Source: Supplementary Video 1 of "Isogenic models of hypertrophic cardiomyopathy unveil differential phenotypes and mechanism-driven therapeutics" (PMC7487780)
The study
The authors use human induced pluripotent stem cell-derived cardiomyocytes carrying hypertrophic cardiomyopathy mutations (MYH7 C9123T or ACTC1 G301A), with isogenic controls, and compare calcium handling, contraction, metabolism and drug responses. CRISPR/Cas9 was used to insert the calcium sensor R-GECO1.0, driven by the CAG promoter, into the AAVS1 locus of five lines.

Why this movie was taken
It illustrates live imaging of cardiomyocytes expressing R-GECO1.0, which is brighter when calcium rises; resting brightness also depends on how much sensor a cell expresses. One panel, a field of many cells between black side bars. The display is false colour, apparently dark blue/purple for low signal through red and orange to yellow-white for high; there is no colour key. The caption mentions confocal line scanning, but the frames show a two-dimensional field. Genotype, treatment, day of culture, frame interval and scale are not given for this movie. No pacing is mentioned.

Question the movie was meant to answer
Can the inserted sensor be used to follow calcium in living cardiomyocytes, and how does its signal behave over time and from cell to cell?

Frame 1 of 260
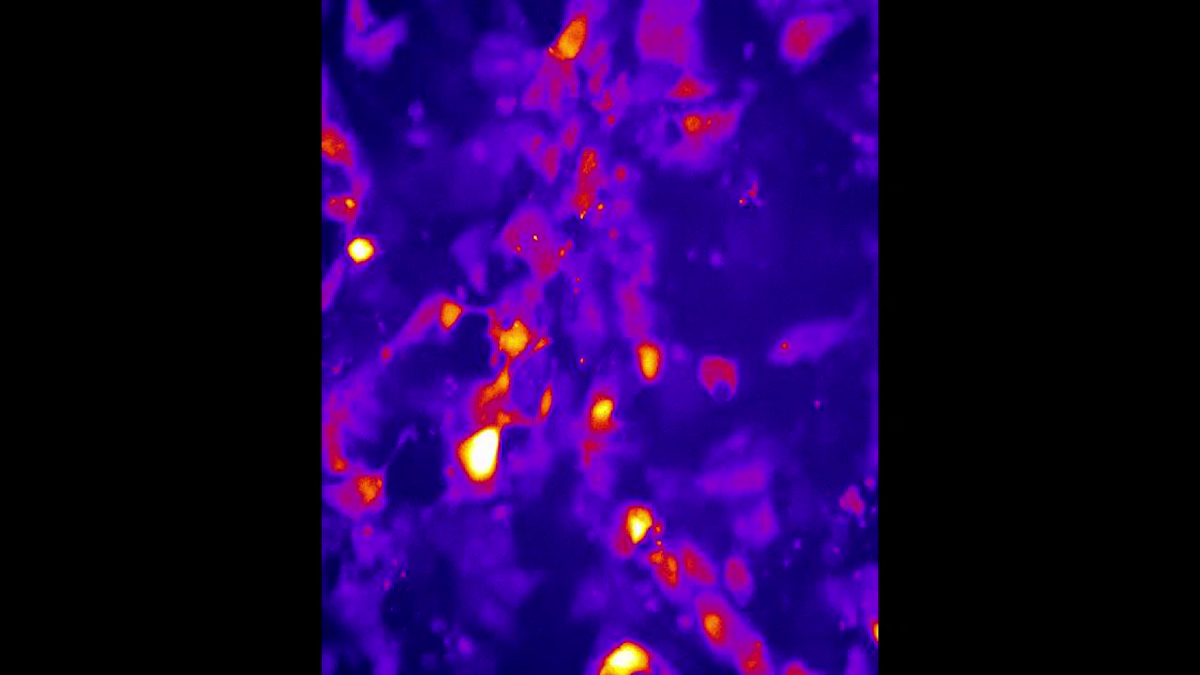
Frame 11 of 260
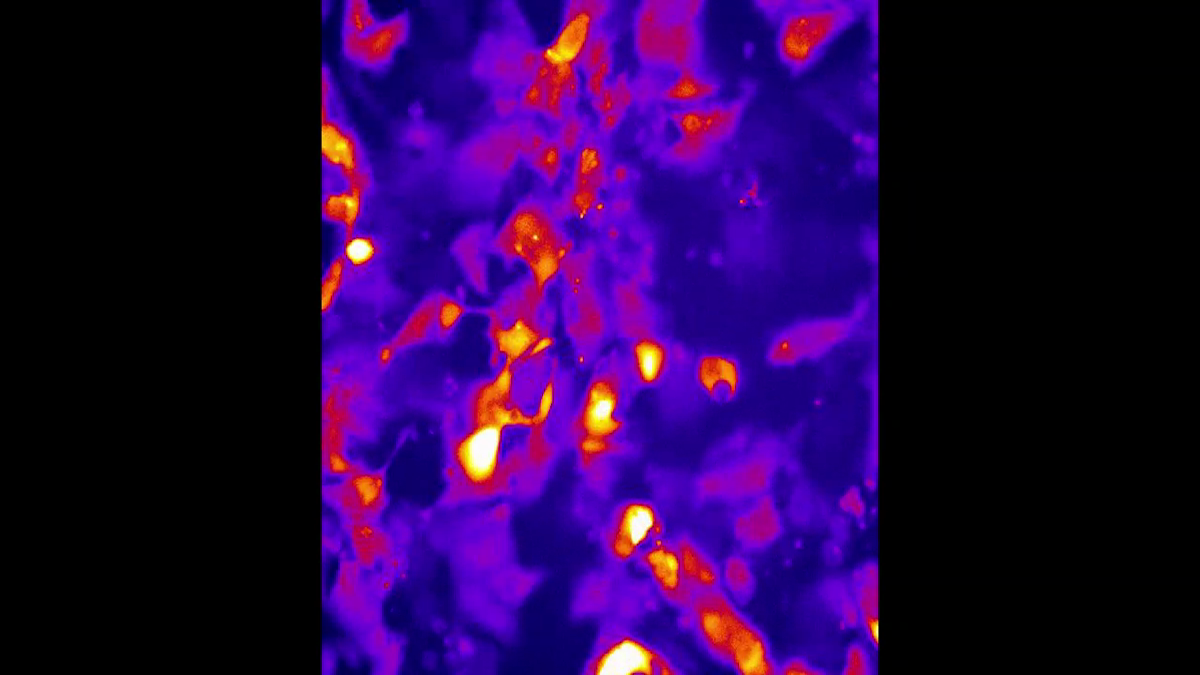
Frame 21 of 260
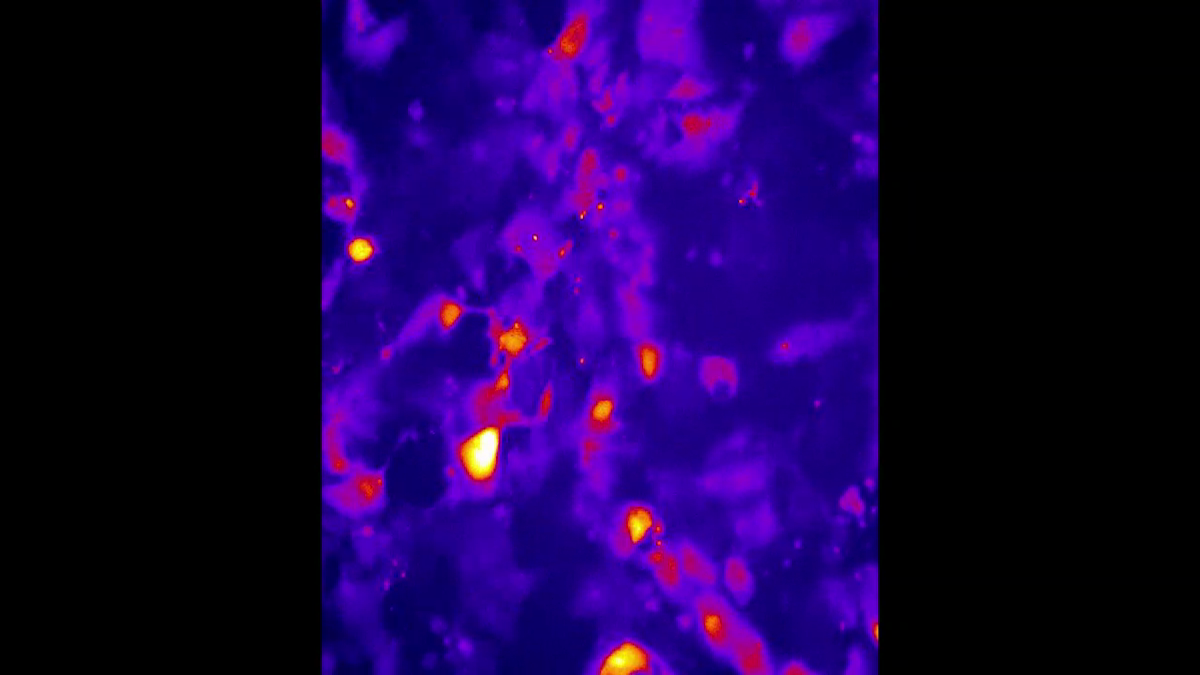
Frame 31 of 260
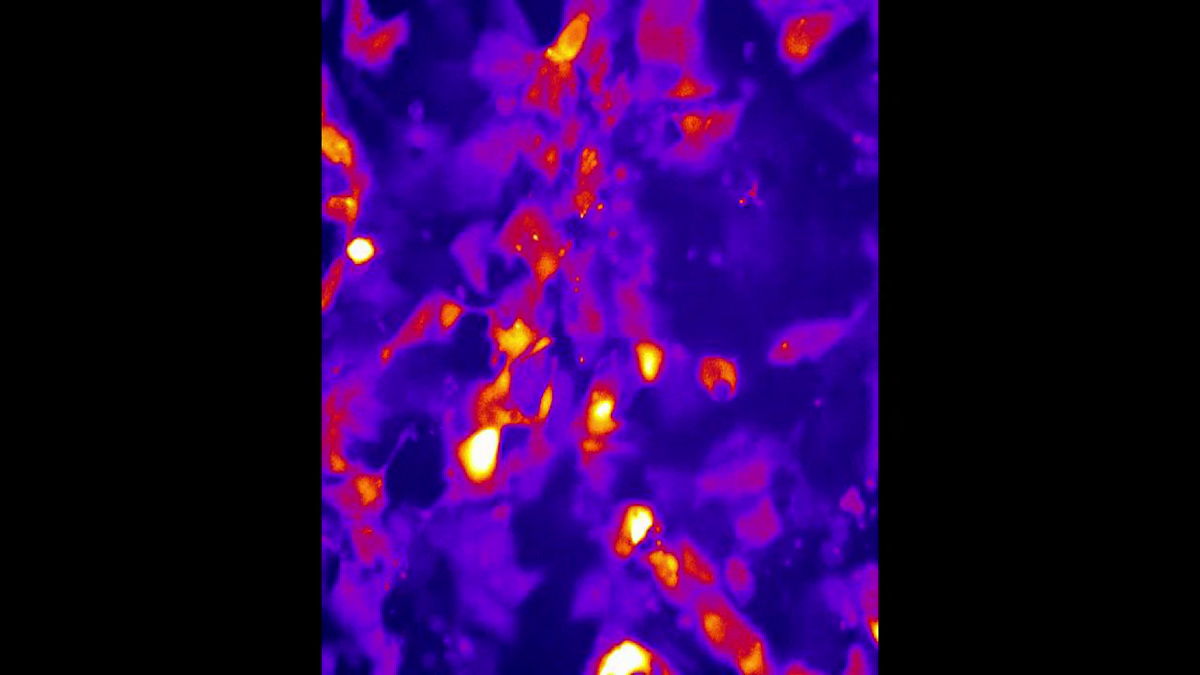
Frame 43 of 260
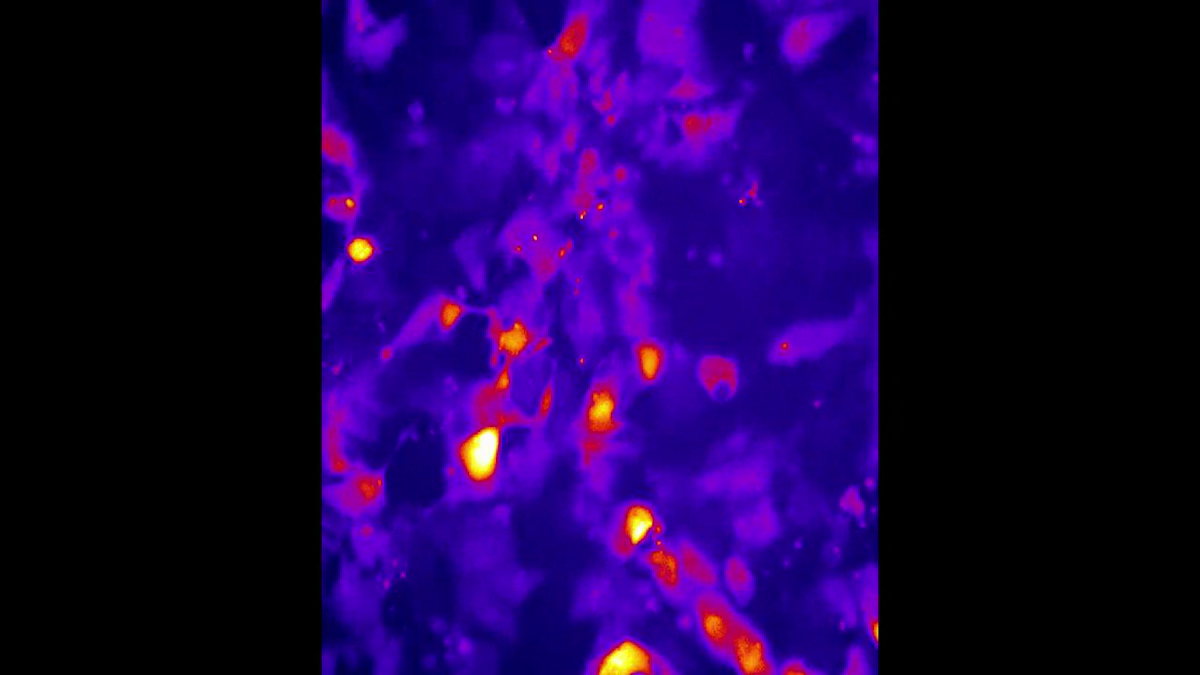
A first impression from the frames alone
The round cell follows the beats but lags immediate neighbours by a large part of the cycle. Seen: near frames 172 and 226–229 this cell is near its minimum while the adjacent left-edge cells are already up. It then saturates and stays bright while they fall (74–75, 126, 185, 236). It still dims and recovers with the shared rhythm. The lag is too local to be explained by distance from the leading region or by scan row. Inference: weak coupling (a high-resistance junction or late triggering), slow release with few organised release sites, heavy sensor buffering, or a different cell type responding to its neighbours could each produce it. Saturation hides the true peak, so part of the apparent late recovery is a display effect.

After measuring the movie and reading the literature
A round bright body peaks late every beat
In one beating sheet of human stem-cell heart cells, one small round bright body starts each calcium rise almost with its neighbours but rises more slowly and peaks about a fifth of a beat later; its cause is untested, and late peaks are common elsewhere in the same field.

Two limits come first. This is one body in one movie, and its cause cannot be tested here: there is no nuclear or troponin stain, voltage record, scale or frame interval. Time resolution is poor too. The file's 260 frames are about 52 images held five times each, and a beat lasts 3.66 images.

What is seen is a real but smaller delay than described. In pixels that never saturate, the body's beat centroid is later than the upper and middle left-edge neighbours in 13 of 13 beats and the lower in 12 of 12, by 0.20-0.29 image, or 5-8% of a beat; two neighbours compared with each other differ by 0.09. The brightest image itself was later in only 9 of 13 beats and the same in 4. At the named frames the body is behind while neighbours rise and above them while they fall, although at 172 it is at mid-range, not near its minimum. Saturation of the core exaggerates the effect but does not make it. Neighbours above and below both lead, so scan order fails.

The folded waveform begins almost with the neighbours, climbs slowly, and peaks about 0.8 image (a fifth of a beat) later; the exact value depends on the fit. I tested delay against slowness directly. A pure shift of the neighbour waveform leaves 11.5-17.1% of variance unexplained; a slow filter leaves 7.2-8.2%, better for all three neighbours. So slow kinetics are favoured over late triggering. But the best joint fit asks for an unphysical negative shift, the last part of the fall is hardly late, and the onset may be slightly late, so a simple slow compartment is incomplete.

The body is not special in peak time: 30 of 76 bright spots peak at least 0.6 image after the reference, though its phase lag ranks fourth of 69. Brightness does not predict a late peak (5 of 16 brightest, 25 of 60 others), which weakens sensor buffering. Sensor speed is an unlikely cause.

A nucleus is a natural candidate: in human stem-cell myocytes, nuclei share onset with cytosol but rise and decay slowly (PMC6466844). Yet only one of four nucleus-like spots here clearly lagged its presumed cytoplasm. A small rounded or coupled cell fits equally.

No paper figure plots this; all eight were opened, and one, the graphical abstract, appears to show the same field as a still. Supplementary figure images were not supplied; legends were read. It is an ordinary, incompletely explained case of a known kind.

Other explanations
1. Late triggering/weak coupling (pure shift): worse than a filter against 3 of 3 neighbours, but a shift of 0.24-0.36 image explains much of the difference and a small part cannot be excluded. No voltage or dye-transfer test. 0.15.
2. Sensor buffering in a high expresser: now weak. Peaks at least 0.6 image late occur in 5 of 16 of the brightest spots and 25 of 60 others; brightness vs peak delay rho 0.14, p 0.23. Phase lag vs resting brightness is rho 0.24, p 0.045. Brightness mixes expression with resting calcium and thickness, so not excluded. 0.08.
3. Display saturation: not the sole cause. Unsaturated pixels lag; simulated clipping moves the peak earlier. It does exaggerate the visible bright phase. 0.02.
4. Sensor saturation or slow sensor: instantaneous saturation moves the peak earlier; R-GECO relaxes in about 5.8 ms at 37 C (PMC10659987). Seconds per image are not known; the comparison uses the paper's mean 21-44 beats/min. 0.03.
5. Passive coupled non-myocyte: also predicts a filtered response; no marker. 0.07.
6. Row order, light from neighbours, motion, compression: row order fails in sign; the lag survives the other controls. Low resolution in time remains the main limit.

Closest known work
PMC6466844 (opened): nearest. Human stem-cell ventricular myocytes; cytosolic and nuclear onsets indistinguishable, nuclear rise and decay prolonged, peak delayed. Same: near-common onset, slow rise, late peak. Different: compartments identified, paced, millisecond line scans.
PMC4405540 (opened): mouse myocytes; nuclear time to peak and half-decline delayed. Same kind; identified nuclei.
PMC10659987 (opened): R-GECO binding kinetics, evidence against a slow sensor.
PMC3123623 (abstract only): fibroblasts between myocytes slow propagation; a lead for rival 5.
PMC9448542 (abstract only): cytosolic and nuclear calcium in hiPSC-CMs; a lead.
What is left as new: only one unidentified body in an R-GECO monolayer with this waveform. Eight... searches are limited to titles and abstracts, so absence of a match is weak evidence.

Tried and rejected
Rejected as sole cause: saturation, row order, neighbour light, motion, held frames. Brightness as predictor of late peak: not supported. Rarity of the late peak: rejected, 30 of 76. Uniformly late nucleus-like spots: not supported, one of four clearly lags. Simple first-order filter as the exact form: not accepted, since the free fit wants a negative shift. Not run because impossible here: absolute timing, cell identity, voltage, coupling. Peak delay and rise shoulder depend on harmonic number.

